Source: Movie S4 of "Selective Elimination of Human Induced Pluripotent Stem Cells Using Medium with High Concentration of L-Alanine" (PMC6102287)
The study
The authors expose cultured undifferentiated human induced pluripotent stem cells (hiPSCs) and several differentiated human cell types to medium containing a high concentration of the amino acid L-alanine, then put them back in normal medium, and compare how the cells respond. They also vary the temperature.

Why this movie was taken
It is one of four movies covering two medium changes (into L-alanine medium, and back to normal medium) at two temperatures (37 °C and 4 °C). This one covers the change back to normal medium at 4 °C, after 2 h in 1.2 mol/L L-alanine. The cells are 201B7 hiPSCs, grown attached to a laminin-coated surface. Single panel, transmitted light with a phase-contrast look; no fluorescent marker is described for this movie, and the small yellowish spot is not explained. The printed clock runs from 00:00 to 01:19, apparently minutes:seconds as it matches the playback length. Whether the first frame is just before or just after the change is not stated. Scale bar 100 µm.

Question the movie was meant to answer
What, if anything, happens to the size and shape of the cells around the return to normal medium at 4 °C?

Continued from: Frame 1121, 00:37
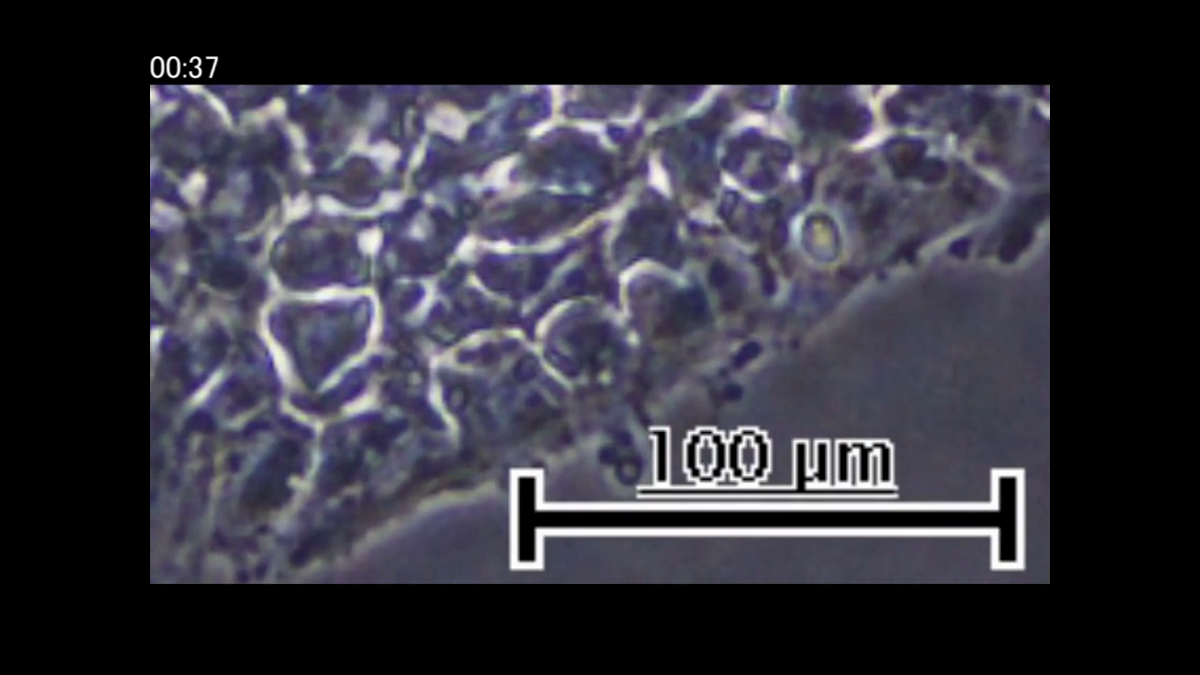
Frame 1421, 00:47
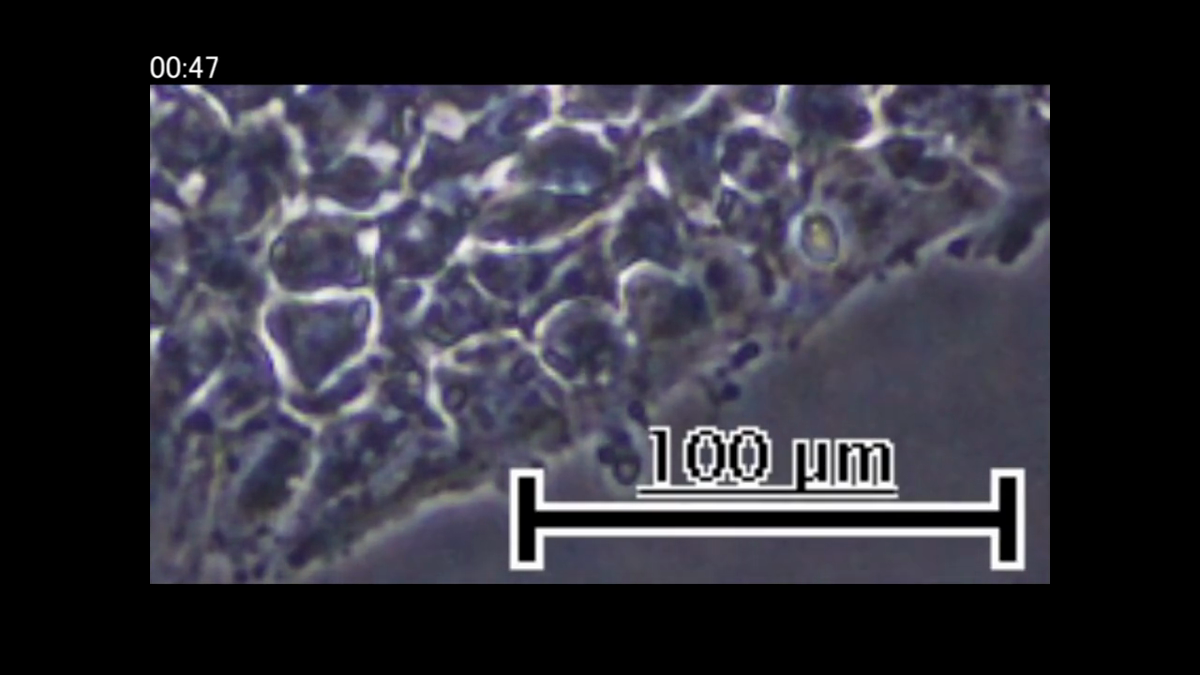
The hiPSCs continue to refill at a steady pace, and much of the space lost to shrinkage has now been taken back. In the group just right of the triangular cell, the branched space loses another quarter of its bright area and breaks into thin lines between rounded cells; the bright gap beside the oval cell narrows too. The band on the triangular cell's left side is now about 2.9 µm. Its bands narrow without losing brightness, as expected if neighbours are pressing back together, and a focus change alone would not produce this.

Rounded bodies in the cells to the lower right of the triangular cell become clearer over the same seconds. Bodies like these were visible in the same cells before alanine in the companion movie, so they are probably old structures, perhaps nuclei, nucleoli or vesicles, reappearing as the surrounding cytoplasm dilutes.

The triangular cell keeps its corners, and the margin stays attached. I see no ballooning or rupture. The absence of any acceleration argues against a large alanine load, though low water permeability in the cold could still be holding the response back.

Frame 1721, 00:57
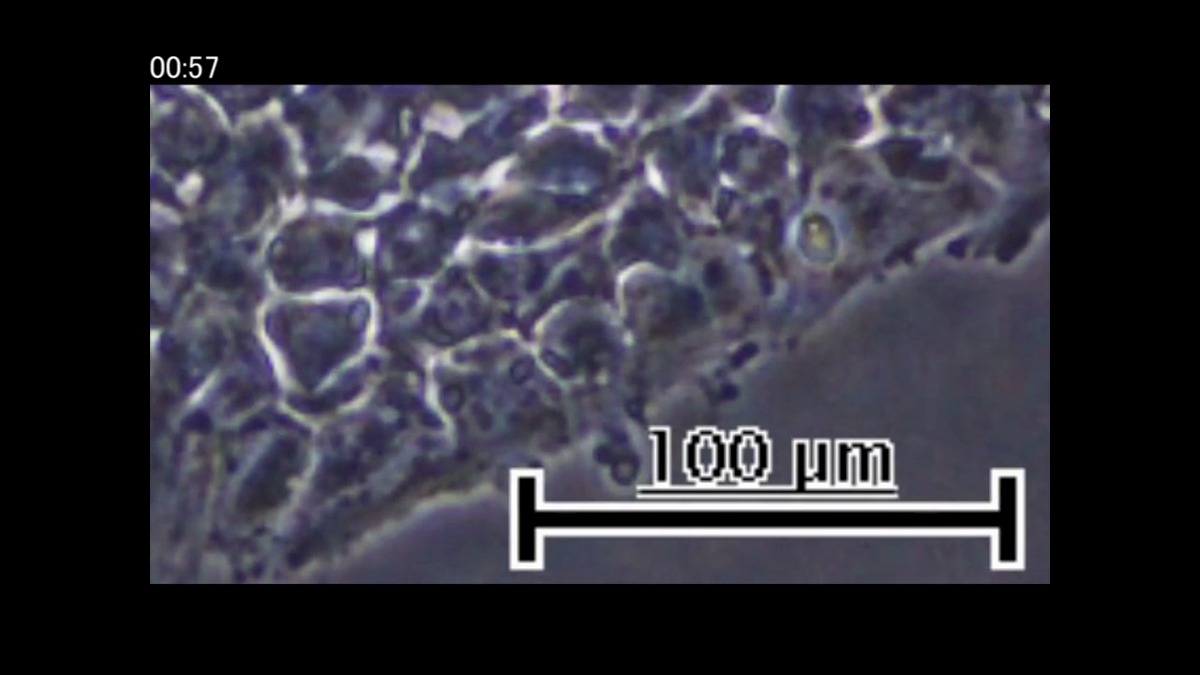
The hiPSCs keep refilling, so neighbours now meet along narrow lines in many places. Bright areas fall from about 12% to 9% of the field of cells in these ten seconds, and the branched space just right of the triangular cell loses another quarter of its bright area. The triangular cell itself gains less: the band on its left side is about 2.7 µm and narrowing more slowly, as expected when the osmotic difference driving water inward runs down. Some larger gaps, such as the one beside the oval cell, stay open though smaller; several of these were already present before alanine in the companion movie.

In the broad cell to its lower right, small rounded bodies gain clearer, ring-like outlines. They were there before alanine too, so injury or new vacuoles need not be invoked.

The colony stays attached, with no clear blebbing or rupture. Nearly a minute after the probable exchange, cells in the 37 °C companion movie had formed large round blebs. The contrast fits little stored alanine after loading at 4 °C, although the movie cannot measure alanine directly and slow water entry could delay any excess.

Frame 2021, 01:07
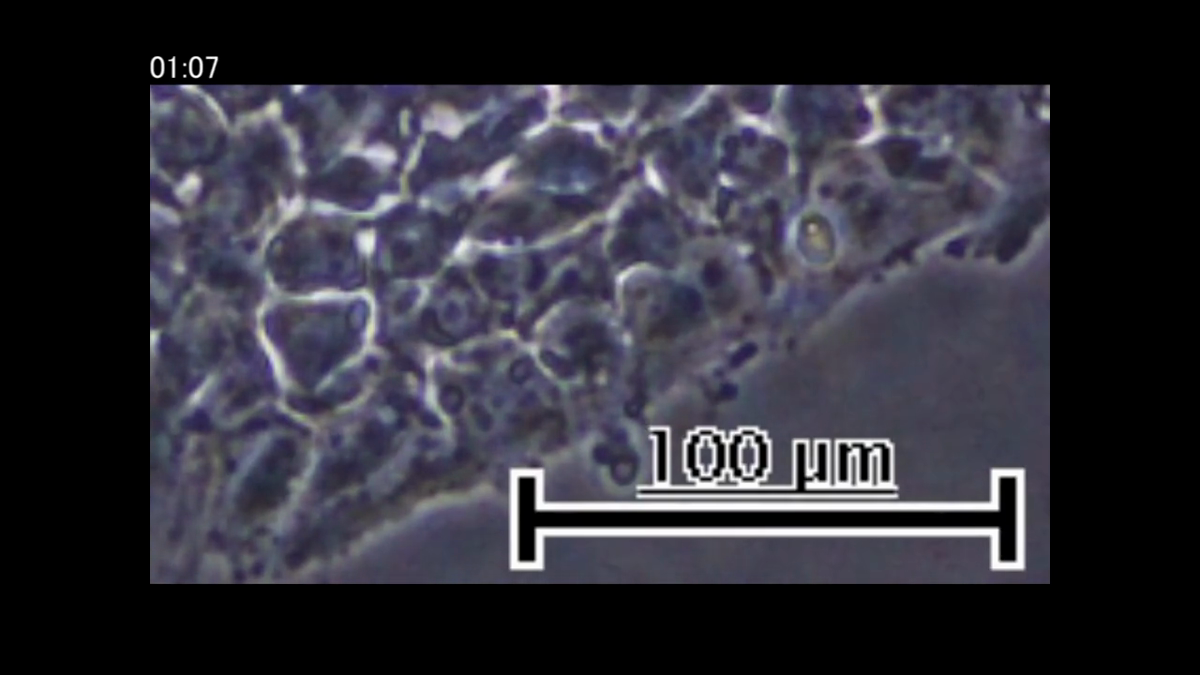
The hiPSCs are still refilling, but the pace is slowing. The band on the triangular cell's left side narrows from about 2.7 to 2.5 µm and bright areas fall from about 9% to 7% of the field of cells, smaller steps than before, while the gap beside the oval cell loses a little more. A volume recovery driven by a shrinking osmotic difference should tail off like this.

Inside the cell just right of that gap, a pale central patch dims gradually, while a ring and dark curved body in the group below become clearer. Both fit cytoplasm that is diluting, with fine focus as a possible contributor.

The triangular cell keeps its corners, and there is no blebbing, rupture or detachment. The bands around it are now close to the roughly 2 µm they measured before alanine in the companion movie, and its outline is fuller. The cells are therefore approaching their original size rather than staying shrunken, which is what cells without much extra solute should do in normal medium. Lighting differs between the two movies, so the match is approximate.

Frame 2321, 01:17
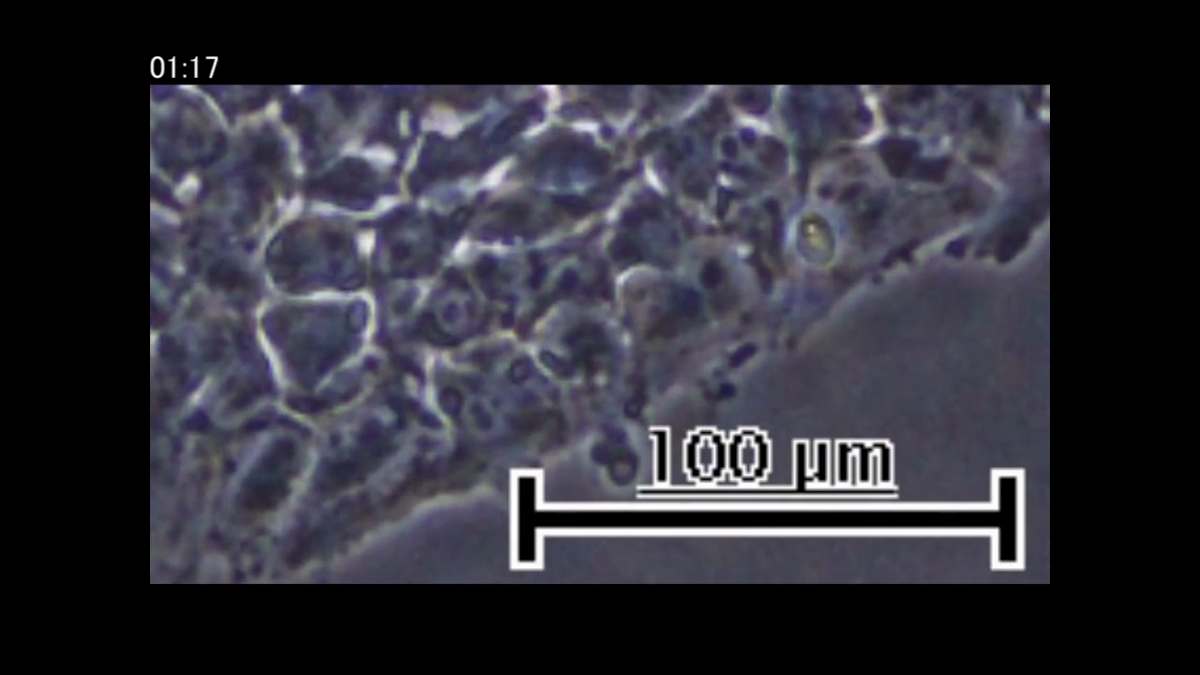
The hiPSCs approach a steady shape, with only slight further refilling and no blebbing, rupture or detachment over these ten seconds. The band on the triangular cell's left side is about 2.4 µm, barely thinner than ten seconds earlier; the gap beside the oval cell and the branched space still lose a little bright area. The pale patch in the cell right of that gap dims a little more, while dark rounded bodies in a cell left of the yellowish spot grow clearer, as they were before alanine in the companion movie. The colony margin stays attached in the same place.

Over about 75 seconds after the probable exchange, the cells have therefore taken back most of the space they lost, without visibly exceeding it. This is what little alanine uptake in the cold would predict, since a large internal load should overswell them, as happened in the 37 °C companion movie. One caution remains: in the cold, water enters slowly enough that the cells have only just neared their original size, so a modest excess might appear later.

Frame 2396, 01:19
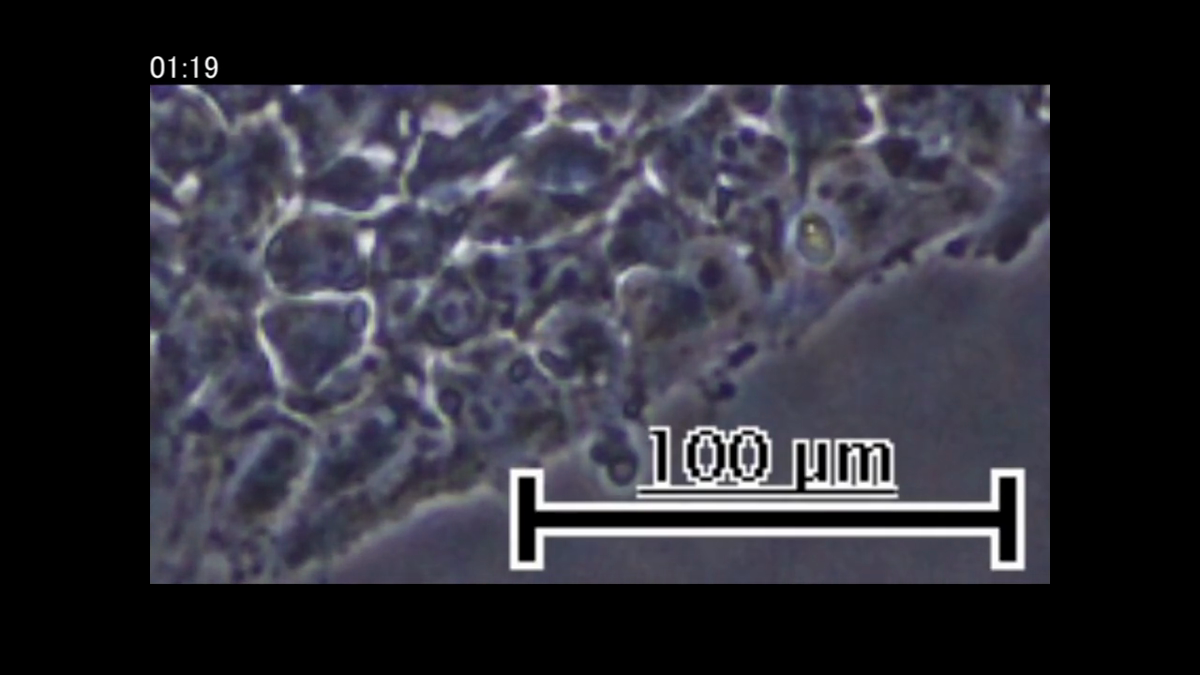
The hiPSCs do not visibly change in these last two seconds: the triangular cell keeps its corners and bright surround, the gap beside the oval cell stays open at the same width, and the margin remains attached, with no swelling, blebbing or rupture. The faint differences inside cells are no larger than the flicker from moment to moment.

The movie therefore ends with cells much fuller than at the start and close to how they looked before alanine. The band on the triangular cell's left side has halved, from about 4.8 to 2.4 µm, against about 1.8 µm before alanine in the companion movie, and the cytoplasm has lost its coarse granules. The cells have regained volume without ballooning, as they should if cold kept carriers from loading them with much alanine. It does not prove that: recovery may not be quite complete, and any later overswelling would fall outside the clip. Attachment and intact outlines also say nothing certain about survival, since later damage would not show here.

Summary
Water crosses the hiPSC membrane faster than most solutes, so cell volume follows the solute balance. Alanine medium shrinks the cells; normal medium should refill them, and overswell them if carriers had loaded them with alanine. At 00:00 the cells are angular and granular, with broad bright bands between them. The companion movie of alanine addition at 4 °C shows the same colony fuller and smoother before shrinking, so these cells are indeed contracted. A brief optical disturbance at 00:02, also seen in the other three movies, probably marks the exchange, and the cells keep their shape through it. From about 00:05 the bands thin. Refilling then runs steadily across the colony: the band left of the triangular cell narrows from about 4.8 µm to 4.0 µm at 00:17, 3.2 µm at 00:37, 2.7 µm at 00:57 and 2.4 µm at the end, against about 1.8 µm before alanine. Granular cytoplasm smooths out. After 00:57 the pace slows, and at 01:19 the colony is still attached, with no visible bursting.

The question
The cells enlarge slowly, from shrunken back toward their original size and shape, but do not balloon, bleb or visibly burst around the return to normal medium at 4 °C. In the 37 °C companion movie, gaps had largely closed about 20 s after the exchange and round blebs emerged at the colony edge by about 30 s, growing large within a minute. The contrast fits water returning to cells with little stored alanine, as cold-slowed uptake would predict. It cannot prove low uptake. Water itself enters slowly in the cold; COS-7 cells needed 610 s to finish hypotonic swelling at 0 °C against 155 s at 22 °C (PMC3161049). These cells have only just neared their original size when the clip ends, so later overswelling is not excluded. Cell height is not shown, phase halos add to the band widths, and the lighting differs between movies.

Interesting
1. Rounded, ring-like bodies become conspicuous inside several cells by 00:57 and 01:19. Similar bodies were visible in the same cells before alanine and were masked during shrinkage. They are therefore probably nuclei, nucleoli or vesicles revealed again as the cytoplasm dilutes, rather than signs of injury. Confidence is moderate for their return, low for their identity. DNA and membrane dyes with confocal stacks would identify them.

2. The spaces narrow while the colony's outer edge hardly moves. Refilling cells may expand into internal gaps while laminin adhesion holds the footprint, so some volume could go into height. At 37 °C the edge did give way to blebs, so this restraint may hold only for modest swelling. Confidence is moderate for the fixed edge, low for the cause. Three-dimensional volume imaging, with integrin blocking as a comparison, would test it.

3. Some gaps remain at 01:19 while others narrow to lines. Several of the remaining ones, such as that beside the oval cell, already existed before alanine, so they are probably normal spaces between cells rather than failed recovery. The yellowish spot also reverses: it lost its ringed outline when alanine was added and regains one here, which suggests that its look follows the medium or the height of the cells. Confidence is moderate. Tracking single cells through both changes with volume imaging would test this.

